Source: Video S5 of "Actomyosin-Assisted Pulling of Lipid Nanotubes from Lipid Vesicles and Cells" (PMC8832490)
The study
The authors coat a surface with heavy meromyosin (HMM), a motor fragment of muscle myosin that moves actin filaments when ATP is present. They link these external filaments to the membranes of lipid vesicles or living cells through biotin and streptavidin, and test how the membranes respond to the motor activity.

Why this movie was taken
It belongs to the first tests on living cells, after work on vesicles. The cells are Jurkat cells, a human T-lymphocyte line normally grown in suspension, functionalised with biotinylated cholesterol so that biotinylated actin filaments can attach. Green is probably the membrane label WGA-Alexa 488, as in the related figure; the actin is not shown. Single-panel confocal time series, probably focused near the substrate. The text available does not say whether the filaments were random or aligned here. The printed clock runs from 00:20 to 13:00, read as min:s, with about 20 s between distinct frames. Scale bar 50 µm. A title text overlies the opening, dimmed image.

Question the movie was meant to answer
Does the shape of the cell membrane change over time on the motor-coated surface, and if so, when, where and how?

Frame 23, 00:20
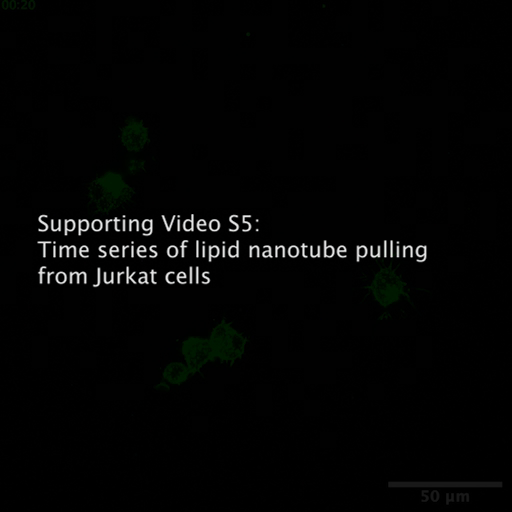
Jurkat T cells have settled on a lawn of myosin fragments that can drag at their membranes from outside. Each cell's plasma membrane is held to its own actin cortex by linker proteins, and lymphocytes store spare membrane in folds and microvilli. Here, biotinylated cholesterol in the outer leaflet can be bridged by streptavidin to external actin filaments. With ATP, HMM heads step toward a filament's barbed end, so the filament glides with its pointed end leading and tugs on whatever membrane it carries. A local pull that overcomes membrane tension, bending stiffness and cortical attachment should draw out a thin tube, and the movie tests whether living cells yield this way.

At 00:20 the cells, probably outlined by WGA bound to surface sugars, are compact bodies about 10–15 µm across, some alone and several touching in a chain. Their margins are already spiky: most projections are only a few micrometres long, but the isolated cell far from the chain has finer ones reaching perhaps 10 µm. These could be the cells' own microvilli or filopodia, retraction fibres, or tubes pulled before recording began. One dimmed frame, without an actin signal, cannot separate these; sustained lengthening along gliding-like paths would favour motor pulling.

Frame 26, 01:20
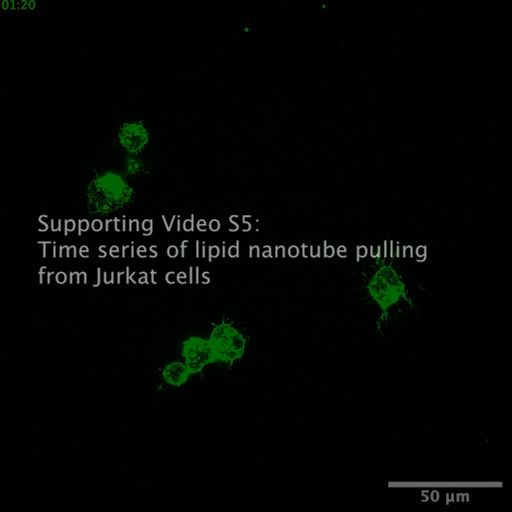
The isolated Jurkat cell is the furthest extended from the start, but nothing in this interval proves that it is being pulled. A branched outgrowth hangs from its lower pole. Its forked base is already visible at 00:20, it reaches about 12–14 µm beyond the pole by 00:40, and it gains no further length by 01:20; its tip only bends and its side branches shift. The rest of the outgrowth was too dim to judge at 00:20, so its apparent arrival may be the recording brightening as the title fades. Fine processes also radiate from the opposite pole and flanks, as they did in the first frame.

The tapered pole suggests that the load is shared over a patch of membrane, perhaps with its cortex, rather than drawn through one point. Branching could mean that several filaments hold it along different paths. A held length with moving branches fits a tube anchored to the motor surface, but a filopodium or a retraction fibre would look the same.

The chained cells and upper cells keep short spikes without clear net lengthening, perhaps because fewer filaments engage them or their membranes resist more.

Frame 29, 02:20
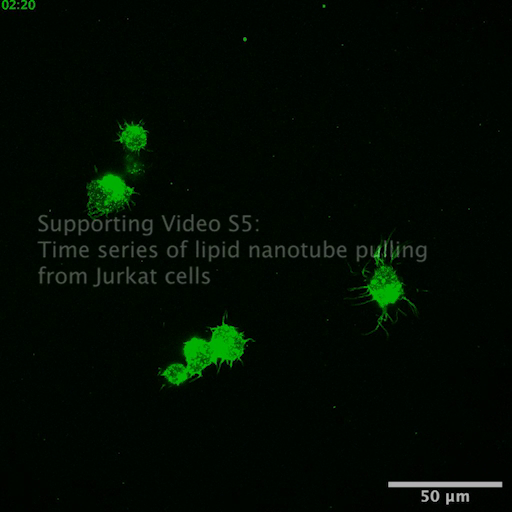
The isolated Jurkat cell now shows membrane processes on nearly every side, as expected if many filaments grip it and glide in different directions. Several long, curved processes reach 10–15 µm from its flank and upper pole, and the branched lower outgrowth persists with its branches spread wider. Persistence and curvature suit soft tubes laid along gliding paths better than stiff, straight filopodia, though without an actin signal this is still inference.

The apparent burst of pulling needs caution. Until 02:00 the cells kept hollow-looking cross-sections and changed little; by 02:20 several, including the topmost cell, are filled with dotted membrane and fringed with spikes at once. The haze of the coated surface strengthens in the same step, beyond what the fade-in explains. The focal plane therefore probably moved closer to the substrate, revealing tubes already there: some straight flank processes that now look sharp were present but blurred at 01:40–02:00. The chained cells' processes remain mostly short, so the isolated cell still carries the longest ones.

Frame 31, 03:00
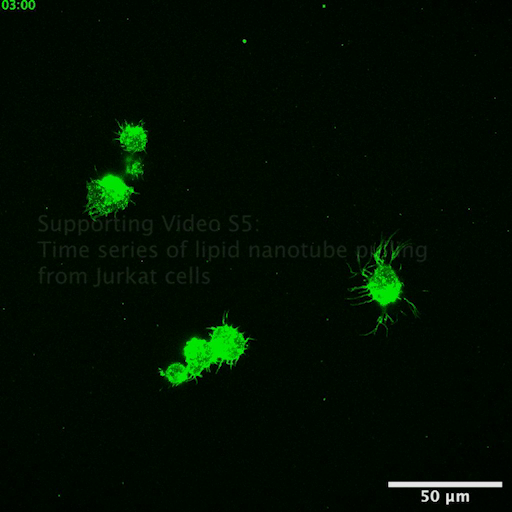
The isolated Jurkat cell keeps remodelling its processes rather than retracting them, so whatever holds them out is sustained. The tuft at its upper pole now looks fuller and splays outward, with one curved process reaching a few micrometres further to the side. The lower branched outgrowth keeps its reach while its base thins and the body's lower margin rounds up. Probably the broad taper is relaxing into the cell as cortical tension draws it back, leaving a thinner tether fixed by filaments on the motor surface, though that stretch may simply lie out of focus.

Supplying such tubes need not strain the cell: at an assumed 100 nm diameter, a 10 µm tube uses only about 3 µm² of membrane, well within what folds and microvilli could release.

The large upper cell's ragged lower edge shows slightly clearer fingers, but brightness is still rising. The chained cells barely change. Cell interiors keep their dotted look, suggesting a steadier focal plane over this interval.

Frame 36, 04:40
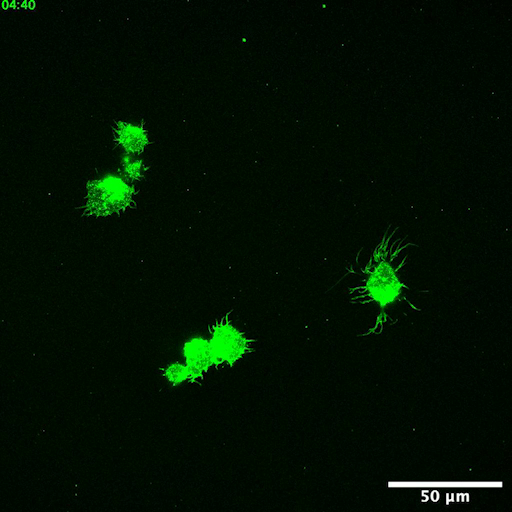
The isolated Jurkat cell now gives the best evidence so far for active pulling. A faint, nearly straight thread leaves its flank tuft between 04:00, when nothing shows there, and 04:20, and it advances about 2 µm more by 04:40, reaching some 12–15 µm from the tuft. The title has gone by 03:20, so fading text cannot explain it. Growth of about 12 µm in one 20 s interval is roughly 0.6 µm/s, about ten times the filopodial extension measured in another cell type (53 nm/s, PMC5651867) and plausible for loaded gliding, although a thread drifting into focus remains possible. Its dimness suits a thin tube carrying little labelled membrane.

The cell's upper tuft also lengthens slightly and fans out, while its lower margin is again drawn into a taper joined to the branched outgrowth. My earlier idea that this taper was relaxing for good is therefore weakened; load there probably fluctuates or focus varies.

The chain also responds, more slowly. Its middle cell pushes or yields a straight process that grows steadily from about 3 µm at 03:00 to 8 µm at 04:20, near 0.07 µm/s, and has collapsed by 04:40. At filopodial speed, this one cannot be credited to the motors. The large upper cell extends a finger a few micrometres sideways by 04:00 and keeps it.

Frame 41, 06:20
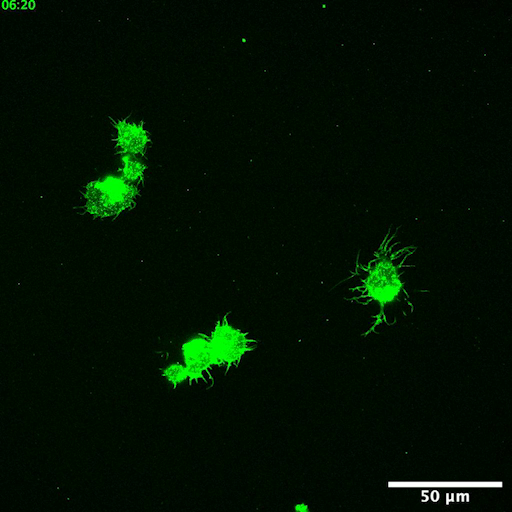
The isolated Jurkat cell's new thread now goes through a full pull, recoil and hold. It advances another 3 µm to nearly 19 µm from the tuft by 05:00, loses about 4 µm by 05:20, and then stays near 14 µm through 06:20 while the tuft around it moves. That fits a leading filament losing its grip and membrane tension reeling the tube back to another anchor. The faint thread on the opposite flank also persists, making a passing focus artefact less likely. Elsewhere the cell keeps rearranging: its lower outgrowth briefly forms a loop, then gathers into a straighter trunk with side branches.

The chained cells yield more clearly. By 05:00 the middle cell has sent out a thin, nearly straight process about 10 µm long, absent 20 s earlier. It keeps most of its length and bends into a hook by 06:20, as a tube would if the filament leading it turned; a filopodium, or movement through the focal plane, could look similar. Faint strands also appear beside this cell, within a hazy glow that suggests membrane lying above the focal plane.

The topmost cell also lengthens spikes outward, and the small cell below it now has a fuller membrane link toward it.

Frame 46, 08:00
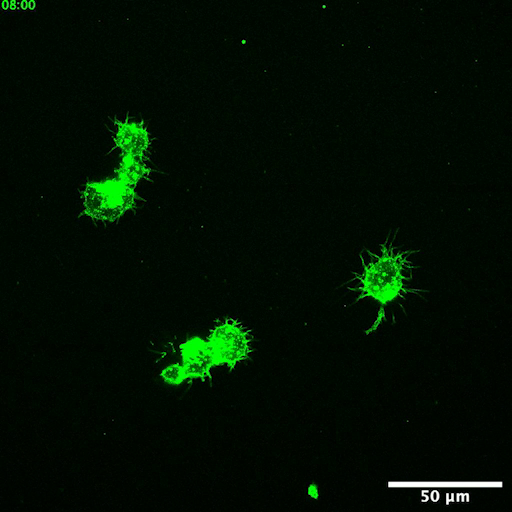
The Jurkat cells go on exchanging extensions rather than simply gaining or losing them. The isolated cell's curved upper and side processes shorten, and its lower branches and curls collapse by about 07:00–07:20 into one ragged trunk whose tip barely moves. Tubes joined at a Y-junction can shorten their total membrane by zipping together, so a lost side grip with the tip still anchored would explain this. Meanwhile its opposite flank extends a process a few micrometres further by 07:20, and the body becomes rounder and broader in the focal plane, probably settling or spreading on the surface.

Pulling also continues elsewhere. The chain's middle cell draws out a new lower process, gaining about 9 µm between 06:20 and 07:20, roughly 0.15 µm/s, after which it shortens slightly and bends. The small upper cell extends a thread sideways by about 07:20 and holds it near 8 µm.

Beside the middle cell, membrane strands become clearer from 06:40. The glow between them strengthens, so they are probably the surface-touching processes of a small cell or lobe hanging above the focal plane, rather than torn-off tubes.

By 08:00 bodies look rimmed and the surface haze has weakened, so focus has risen; the last apparent shortenings are unsafe, whereas the trunk's collapse came before it.

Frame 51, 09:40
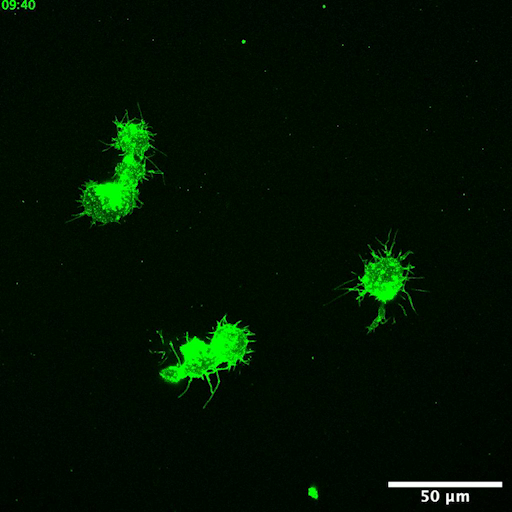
The Jurkat membranes are still being pulled out, most clearly along the chain's lower margin. All cells regain spikes and dotted interiors together by 09:20 while the surface haze recovers, so focus returned toward the substrate and much of the apparent burst is unsafe: one long lower process, nearest the small end of the chain, was already there as a blur at 09:00. Its neighbour further along does seem to grow, from a short stub at 09:00 to about 13 µm at 09:20, though the focus shift overlaps that step.

Growth between 09:20 and 09:40, with focus more alike, is better evidence. This same process advances about 5 µm, roughly 0.27 µm/s, to some 18 µm, and a shorter process beside it leans in to meet it at a Y-junction, as fluid tubes can. The study's vesicles, which have no cortex, form similar branched tubes, so membrane pulled from outside is enough to make this shape. Loaded motor pulling fits, though a fast filopodium cannot be excluded.

Meanwhile the isolated cell's faint flank thread, nearly 30 µm long at 09:20, shortens to about 20 µm, probably because a grip failed and tension reeled it back. On the chain's other side, a new process about 10 µm long extends past the strands beside the middle cell without visibly joining them.

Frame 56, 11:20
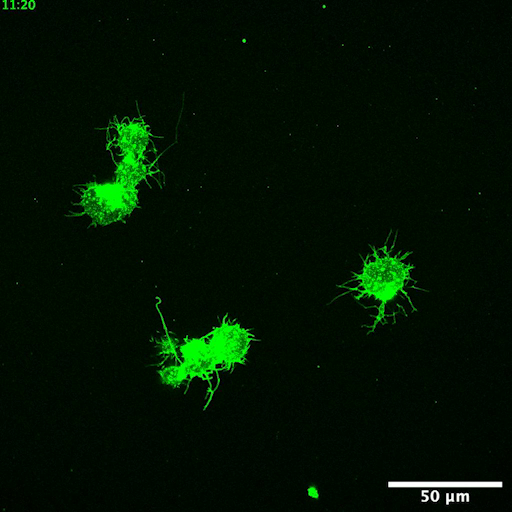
The Jurkat cells now give the strongest evidence yet for motor pulling. Beside the chain's middle cell, the short process of 09:40 shoots from about 11 to 31 µm by 10:00, averaging 1 µm/s while neighbouring outlines barely change. That far outpaces filopodial extension measured elsewhere (about 0.05 µm/s, PMC5651867) and suits HMM gliding. It gains only 4–5 µm more by 10:20, then its tip curls into a lasting hook by 10:40. Probably the leading filament turned or stalled, yet still anchors the tube against recoil.

The upper cells now yield in the same way. The topmost cell sends out a thread of about 16 µm by 10:00 and another in a new direction by 10:40, each lost or folded back within 20 s, so some grips last only seconds. The small upper cell's faint thread, absent at 10:20, is some 20 µm long by 10:40 and reaches roughly 40 µm by 11:20. Its kink shifts cellward as its tip advances, as a taut tube slipping between grips might.

The isolated cell's lower trunk splays into branches again, so its earlier bundling was reversible. The strands beside the chain fill from the centre into a spiky patch between 10:20 and 11:20. Neighbouring cells and the surface haze stay similar meanwhile, so a focus shift is unlikely; probably a small cell or lobe is settling onto the surface.

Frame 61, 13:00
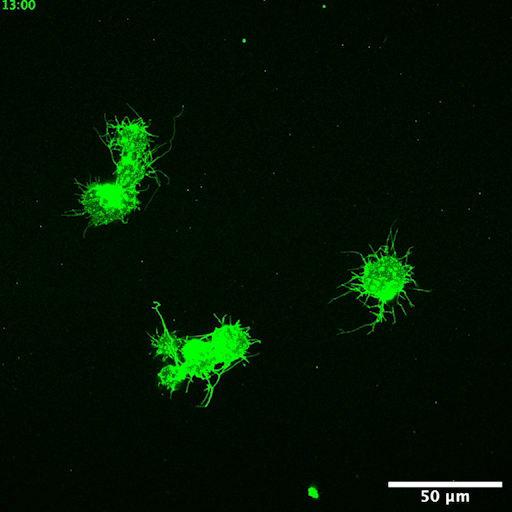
The Jurkat membranes end the movie still being pulled, and two more tubes show the full cycle of fast extension, partial recoil and holding. A faint thread shoots sideways from the isolated cell's lower outgrowth, gaining roughly 18 µm between 11:20 and 11:40, about 0.9 µm/s, while neighbouring processes hardly move. It advances a little more by 12:00, then shortens by about 8 µm by 12:20 and stays. The small upper cell's long thread likewise advances until 11:40, loses roughly 14 µm by 12:00, then keeps its reach. Probably the leading grip failed and tension reeled the membrane back to a remaining anchor; the upper thread's waviness afterwards suggests slack.

Both threads brighten with time, but not simply because they shortened: the lower one has about doubled in signal by 12:00, while still extended, and the chain's hooked process brightens too at nearly constant length. Tubes probably start thin and then fill with labelled membrane, widen or gain partners.

New threads appear beside the upper cells and on the isolated cell's flank, while no body is dragged along. Yielding therefore remains local. Motor pulling is well supported: in the study's single-time 3D recordings, linked cells carry long processes at substrate level, whereas a cell without biotinylated cholesterol has only short stubs. It remains unproven here without an actin signal or an ATP-free control.

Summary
Jurkat T cells sit on a lawn of HMM that, with ATP, can glide external actin filaments linked to their membranes. Where pulling overcomes membrane tension, bending stiffness and cortical attachment, membrane should be drawn into thin tubes, supplied probably from surface folds and microvilli. The isolated cell carries the longest processes from the start, including a branched outgrowth of 12–14 µm by 00:40; the fading title and a focus shift near 02:20 hide when they formed. Its first clear new thread appears by 04:20 (about 12 µm in 20 s), advances to 05:00, recoils about 4 µm and holds. The chain gives a slow process at 03:00–04:20, a fast one by 05:00, and two lower processes that meet at a Y-junction by 09:40. The fastest extensions come late: about 20 µm within 20 s beside the chain (09:40–10:00), a thread reaching roughly 40 µm from the small upper cell (10:20–11:20), and about 18 µm from the isolated cell (11:20–11:40). Some then shorten and hold, probably because a grip fails and tension reels membrane back to a remaining anchor. No body is dragged along, although the isolated cell's outline in the focal plane widens from about 16 to 20 µm, probably by settling or spreading.

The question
Yes, the membrane changes shape, mainly locally: thin processes extend, bend, branch, join and partly retract. The isolated cell clearly changes from 04:20, the chain from 03:00 slowly and 05:00 quickly, and the upper cells most from 10:00. The best evidence is 09:40–10:00 and 11:20–11:40, when single processes advance at about 0.9–1 µm/s while neighbouring outlines barely move; filopodial extension measured in another cell type was about 0.05 µm/s (PMC5651867). The bursts at 02:20 and 09:20 are weaker because focus shifted. The movie clearly answers whether, and largely when and where. It answers how only partly: speed and recoil fit motor-pulled tubes, and a companion 3D recording without biotinylated cholesterol shows only short stubs, but that is one time point and there is no actin signal or ATP-free control.

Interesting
1. Slow and fast processes coexist. One chain process grows at about 0.07 µm/s, a filopodial speed, before collapsing; others advance at 0.6–1 µm/s. The rates are fairly certain, but whether they mean two mechanisms or one motor under different loads is a guess. Image labelled filaments with a LifeAct reporter in the cell, and block cellular actin assembly while leaving the external filaments gliding.

2. New tubes start dim and brighten over one to three minutes. This happens after recoil, but also before it and in tubes that keep their length, so shortening is not required. Tubes may widen, zip with others, or fill slowly with WGA-bearing glycoproteins that the cortex holds back. I am fairly sure of the trend, less of its cause, since the display is uncalibrated. Test with a lipid dye beside WGA, and photobleaching of single tubes.

3. Strands beside the chain, seen from about 06:00 within a growing glow, fill into a compact spiky patch between 10:20 and 11:20 while focus looks steady. A small cell or lobe settling from above is most likely. A torn-off fragment is less so: detached neutrophil tethers take about 4 h to round up (PMC8230032). Test with z-stacks, a nuclear stain, and photobleaching to check membrane continuity with the chain.

